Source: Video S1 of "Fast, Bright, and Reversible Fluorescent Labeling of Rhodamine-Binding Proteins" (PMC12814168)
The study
The authors engineer small protein tags, derived from a bacterial multidrug-binding protein, that bind unsubstituted rhodamine dyes without a covalent bond. They test the tags in cultured cells, nematode embryos and zebrafish larvae, and with several kinds of microscopy.

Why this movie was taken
It belongs to the single-molecule tests of one tag, Rho-tag, made to judge its use in PAINT, a super-resolution method. Fixed U2OS cells (human) express a Rho-tag fusion and are imaged with a low, nanomolar concentration of the dye tetramethylrhodamine (TMR). The file list names the fusion as the intermediate filament protein vimentin; the main text cites this video for the membrane receptor CD86, so which one is filmed is unsure. The text describes TIRF illumination for the CD86 experiments. One greyscale panel, 64 by 64 pixels; bright signal is TMR fluorescence. The white bar is a scale bar of unstated length. Frame interval is not given; about half of the 1000 frames are duplicates.

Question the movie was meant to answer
How does the dye signal at individual positions behave over time?

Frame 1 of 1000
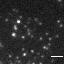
Each fixed U2OS cell here holds Rho-tag fusions locked in place, bathed in nanomolar TMR. Rho-tag has a pocket, inherited from a bacterial multidrug-binding protein, that holds the dye without a covalent bond, so TMR can bind, leave and be replaced. Free dye diffuses too fast to form a sharp spot, whereas dye held on an immobile tag emits from one point until it dissociates or bleaches. PAINT depends on this exchange: each binding event gives one localisation, and fresh dye from solution can light the same site again. The movie asks how long signals last at each position and whether they return.

At the start, a few dozen separate spots stand out from a dim background, so probably only a minority of tags carry visible dye at this moment. Most spots are compact, as expected for single emitters. Their brightness varies widely, and the brightest may hold several dyes or lie better placed in the excitation field. One elongated signal is probably two or more neighbouring bound dyes. The spots are clustered unevenly but trace no clear filament, which cannot decide between vimentin and CD86 when so few sites are lit. A single frame also cannot separate tag-bound dye from TMR stuck nonspecifically to the cell or glass.

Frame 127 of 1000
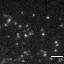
Bound TMR has turned over almost completely, as expected if dye occupies each tag only briefly. The brightest spots of the first frame are gone within about 20 frames, and later bright ones are just as short-lived, so most signals last less than that gap. Loss could mean either dissociation or bleaching; one disappearance cannot separate them. Yet a few dozen spots are still lit, mostly at other positions, so new binding keeps pace with loss, probably fed by unbleached dye from solution.

This weakens permanently stuck TMR as the main source, though brief nonspecific binding remains possible. One site near the right edge is lit at the start, goes dark, lights again midway, goes dark and is lit now. That suggests rebinding, but with so many spots a neighbouring tag or chance overlap could mimic it. Single rows of spots come and go, but the positions lit so far are not scattered at random: dyes from the second half of this interval tend to land where earlier ones did, and together they begin to form short curved strands. This is an early hint of tags on filaments such as vimentin.

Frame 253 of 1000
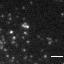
TMR keeps cycling through the tagged sites at a roughly steady rate: each moment shows a few dozen bound dyes, with no sustained fall in number or peak brightness. Bleaching is therefore not visibly using up the binding sites; dye lost to it or to dissociation is probably replaced from solution. Most bright spots again last only a few real exposures.

Two signals break this pattern. Right of centre, one position stays lit from about frame 191 to now, some 30 exposures in a row, mostly dim after a bright start; a dye held unusually long, a packed cluster of tags or a sticky spot would all fit. At the lower right, a very intense, broad signal flares at 193 to 195 and is gone by 199, perhaps a brief dye aggregate.

The tight bright group now left of centre, probably several dyes bound side by side, formed in a patch where weaker signals kept changing shape, which fits repeated binding among dense tags. Taken together, the dyes bound so far recur at the same places and join into thin curved strands, favouring vimentin filaments over a spread-out membrane receptor. The top edge stays sparse, probably because few strands reach it.

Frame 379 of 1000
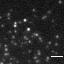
The tags keep exchanging TMR without visible depletion: about a third of the way through, a few dozen bound dyes are still lit, some as bright as before. The bright group left of centre broke up within about 4 frames, leaving only weaker neighbouring spots, so its several dyes were all short-lived. Bright signals were scarcer about 20 frames ago and are plentiful again now, which fits random fluctuation in how many dyes are bound rather than a trend. The position right of centre that stayed lit through the end of the last interval remains lit in almost every exposure here, far longer than its neighbours, so it is not a typical tag visit.

A candidate for rebinding lies near the upper right corner, where a spot is lit around frames 291 to 315 and again at 375 to 379, within about a pixel. Few spots light there, making chance overlap less likely, though a neighbouring tag or repeated nonspecific sticking remains possible.

Single rows still form and vanish, but that is only because few sites are lit at once. The dyes bound so far now add up to a connected web of thin, curved strands across most of the field. This strongly favours vimentin; CD86, a monomeric plasma-membrane receptor (PMC4642553), would not be expected to line up this way.

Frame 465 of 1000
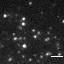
Rho-tag holds TMR for variable times, and a few binding events here probably outlast the usual brief visit. A bright dye near the centre at the previous note is still lit, though dimmer, about 14 frames later (roughly seven real exposures, given the duplicates), then gone. A bright signal just right of it stays in place over a similar gap, as does another farther right, which brightens before disappearing. One long-held dye could explain each case, but so could departure and rapid rebinding between samples. A spread of bound times is expected if dissociation is random, and bleaching would cut some short. The exceptional site right of centre, lit almost without a break for well over 200 frames, falls dark after about 437, so even that signal is not permanent.

Most other bright signals still change position between samples. Bright binding becomes scarce just before now, then recovers with several intense spots, so tags remain available and there is no sustained depletion nearly halfway through. Elongated signals recur near the centre with different orientations, as expected when neighbouring tags along crossing strands light in changing combinations. Where new dyes land still matches the strands already traced, in keeping with fixed vimentin filaments.

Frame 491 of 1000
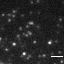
Individual TMR visits can now be bracketed more tightly, and their durations clearly vary. Two bright neighbours in the upper left-centre stay fixed for at least 4 frames (about two real exposures), fade, and are gone within about 13. The brightest dye below them leaves within 9, and a more intense signal beside it lasts less than 9. In contrast, a spot near the upper left, present by frame 478, is still lit 13 frames later. Either one dye stays bound that long or rapid replacements hide the gaps.

Two places show returns. At the lower left-centre, a bright spot is present at 478, absent at 482 and back by 487 within about half a pixel, then still lit now. Right of centre, the brightest dye now sits within half a pixel of the site that stayed lit for so long before about 437. Rebinding to the same tag fits both, but a neighbouring tag, nonspecific sticking or blinking of one bound dye would look similar, and the second place is unusual enough to suspect a cluster or sticky spot. Bright binding thins around 482 and then partly recovers, which again looks like fluctuation in occupancy rather than loss of tags.

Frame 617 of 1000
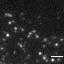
TMR is still exchanging on the fixed tags well past halfway, with no lasting depletion: the bright dyes of the previous note are gone by the next sample, about 21 frames later. Bright binding is plentiful at frames 512 and 533, thins by 596, and now recovers, including several intense signals along the lower right. That again fits fluctuating occupancy supplied from solution.

Near the centre, a site bright at 512 is dark at 533 and lights again at 554 within about half a pixel, now beside a brighter neighbour. Rebinding to one tag fits, but the crowded patch makes a nearby tag a real alternative.

A diagonal line of bound dyes from the upper left toward the centre appears at 512, partly at 533 and again at 554, then fades. It follows strands that earlier dyes had already traced, so its loss means the tags emptied, not that the line was chance. The recurring web is what tags along vimentin filaments would give and is hard to explain with scattered CD86.

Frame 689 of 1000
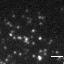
Rho-tag sites are still taking up and losing TMR at a similar rate more than two-thirds of the way through. Bright binding is plentiful at frame 665, thins at 677 and recovers by 689, so the dip was temporary rather than tag loss. The intense, slightly elongated signal now at the lower centre was absent 12 frames ago and probably includes more than one dye.

In the sparser right-hand region, one site is lit at 617, dark at 629 and lit again at 641 within about half a pixel, as rebinding would predict. Another, at the right edge, is lit at both 641 and 653, then gone, so it reflects either a longer visit or rapid replacement.

Near the centre, signals at 653 and 689 nearly coincide, while weaker ones between lie about a pixel away. Neighbouring tags probably contribute, so returns within a pixel are not proof of one tag. This is expected if many tags sit side by side along the same strand. The present curved row differs from the earlier diagonal, but both belong to the wider web that the dyes have built up over time, which points to vimentin.

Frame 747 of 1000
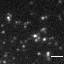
Three-quarters of the way through, TMR exchange continues without sustained loss of occupied sites, and one place gives a better-aligned return than most so far. Right of centre, a bound dye is visible at frames 699 and 708, dark from about 717 to 745, and bright again now within a small fraction of a pixel. Rebinding to one tag is the simplest reading, though a close neighbour or a recurrently sticky spot remains possible. In the sparser region above it, a spot faint at 689 is strong now at almost the same point, but this return is less clean: a dim dye lit less than a pixel away at 705 to 707, and faint signal built up there from about 729. Several tags along one strand are a likely explanation.

Just left of the first site, elongated signals change length and tilt between samples, as expected if several crowded tags fill in different combinations. The bright central dyes at 737 and now lie nearly two pixels apart, so they are probably separate binding events. Short rows at 699 mostly dissolve by 708, yet the sites they mark lie on the same web of strands that fills in whenever enough dyes are pooled, consistent with vimentin filaments.

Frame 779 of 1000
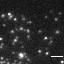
TMR visits at the tags still span a range of lengths. The two returned dyes of the last note are both gone 5 frames later (two or three real exposures), whereas near the upper left edge a spot absent at frame 763 is lit at 768, 774 and now, at essentially one position. A single dye held for at least 11 frames, or rapid replacements, would explain it. An intense lower-right signal also holds position from 752 to 758, then vanishes by 763.

In the same lower-right area, a dye seen at 774 and now sits about a pixel from another signal seen at 758, so it could be a neighbouring tag rather than a return. The crowded patch left of centre lights as a blur at 763, breaks into separate spots by 774 and is nearly dark now, while an intense, broad signal has appeared at the lower left, where only a compact bright spot stood 2 frames ago. This looks like shifting occupancy, not tag loss. A faint chain of spots at 758 does not itself recur, but with so few tags filled at once a vimentin filament would show only in such passing fragments.

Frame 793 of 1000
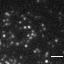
Bound dyes are handing over between closely spaced, fixed sites. In the upper left-centre, one site stays lit from frame 779 to 791, a second brightens by 788 and a third appears by 791; now only the last two remain. The bright pair at 788 and the present pair therefore share just one position, giving an apparent shift that is really separate tags filling and emptying.

Longer occupancy is also clear: a dye at the left edge holds position for at least 12 frames (about six real exposures) before vanishing by 793. The intense lower-left signal was gone by 781; it was broad for only about one exposure, much like the larger flare at 193 to 195. Several independent dyes would rarely leave together, so a brief dye aggregate is at least as plausible as a packed group of tags.

Near the centre, a faint diagonal trace at 788 becomes a row at 791, then a cluster along part of that line. Samples this close share dyes, so this row alone proves little. However, dyes bound hundreds of frames apart have traced the same web of strands, which makes tags on vimentin filaments the better reading and CD86 unlikely.

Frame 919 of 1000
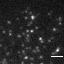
The sites marked by Rho-tag still load fresh TMR more than nine-tenths of the way through. The number of bound dyes wanders, with low points near frames 849 and 867, but is back to a few dozen now, though many are dim, so lasting loss of working tags is not evident.

At the lower centre-right, a dye signal is intense around 814, dark throughout from about 865 to 901, and lit now within about half a pixel. Between 819 and 863, however, other dyes light repeatedly within a pixel or two, so neighbouring tags on one strand explain these returns as well as one reloading tag. The left dye of the bright pair in the previous note also has a near-exact successor at 877, after shifted signals between. Right of centre, a dye that appears at 899 is still lit now, already a longer stay than most.

A diagonal row of bound dyes from the upper left toward the centre forms at 856, and a steeper, curved one at 877. The paths differ because different stretches of the same web are filled each time; new dyes land mostly on strands traced before, which supports vimentin filaments.

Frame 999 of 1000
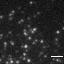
TMR is still exchanging on the fixed tags at the end of the movie: a few dozen dyes remain bound, as many as at the start, so neither bleaching nor loss of tags has exhausted the working sites. Most visits stay brief. The intense dye at the lower right is gone by frame 932, and the bright arc that forms right of centre at 946 has dispersed by 959.

One site right of centre behaves differently. Lit since 899, it shows signal in every exposure through to now, about 50 in a row, while its neighbours come and go. It starts as the dim partner of a bright dye and brightens after about 977. With typical visits lasting only a few exposures, one ordinary tag visit of this length is very unlikely; close tags reloading in turn, an unusually tight or protected site, or a sticky spot fits better.

Dyes also appear near the sparse top edge at 986 and 999. The one now lies where a strand reaches that edge, while the earlier one lies off any clear strand and may be nonspecific. Over the whole recording, bound dyes retrace one stable, branching web of thin curved strands, so the filmed fusion is most probably vimentin.

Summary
Rho-tag holds TMR in a pocket without a covalent bond, so each tag can bind a dye, release it and bind another. In this fixed U2OS cell the tags are held in place, and a dye becomes a sharp spot only while it is immobilised. About 30 dyes are visible at any time, from frame 1 to frame 999. The number rises and falls (bright dyes are scarce at about 121, 609, 677 and 867) but shows no trend, so working tags are not visibly depleted; fresh dye probably replaces what is lost by dissociation or bleaching. Visits are short: half of the bright ones end within about three real exposures (roughly six frames), about a quarter outlast five, and only about one in a hundred outlasts fifteen. Single frames show only scattered dyes, because few tags are filled at once. Pooled over time, the dyes trace a branching web of thin curved strands that is the same in the first and second halves. The fusion is therefore most probably vimentin; CD86, a monomeric plasma-membrane receptor (PMC4642553), would not be expected to form such strands.

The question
Signals at individual positions switch on, usually stay for a few exposures, switch off, and the same place is often lit again later. The movie answers this clearly for overall behaviour. A clean return occurs right of centre (lit at 699 and 708, dark from about 717 to 745, lit at 747), and another at the lower left-centre (lit at 475 to 479, dark, lit from 485 to 495). For single tags the answer is partial. Long after a visit, new dyes land more often near its position than elsewhere, but this preference fades smoothly over about a pixel, as many tags along one filament would give. Most returns therefore cannot be assigned to one tag, and blinking or sticky spots could mimic some. Without a frame interval no bound time in seconds can be given, and dissociation cannot be separated from bleaching.

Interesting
1. Two sites right of centre do not behave like the rest. One is lit almost continuously from about 191 to 437, relights at 491 and often later, and is occupied about three times as often as any other position. The other is lit in every exposure from 899 to 999. Packed tags, slower release or a sticky spot could explain them. I am confident of the signals, not the cause. Untagged cells and a binding-deficient tag would help.

2. Intense, broad signals flare at the lower right (193 to 195) and lower left (779) and are gone within one or two exposures. Independent dyes would rarely leave together, so TMR aggregates touching the cell are plausible, with dense tag clusters as the alternative; confidence is low. Dye-only controls would test this.

3. The web of strands emerges only from pooling, which is how PAINT builds an image. Strands are dense at the centre and lower left and few along the top and upper right, where scattered dyes off any strand may be nonspecific. Confidence in filaments is high and in vimentin fairly high; co-staining vimentin would settle it.

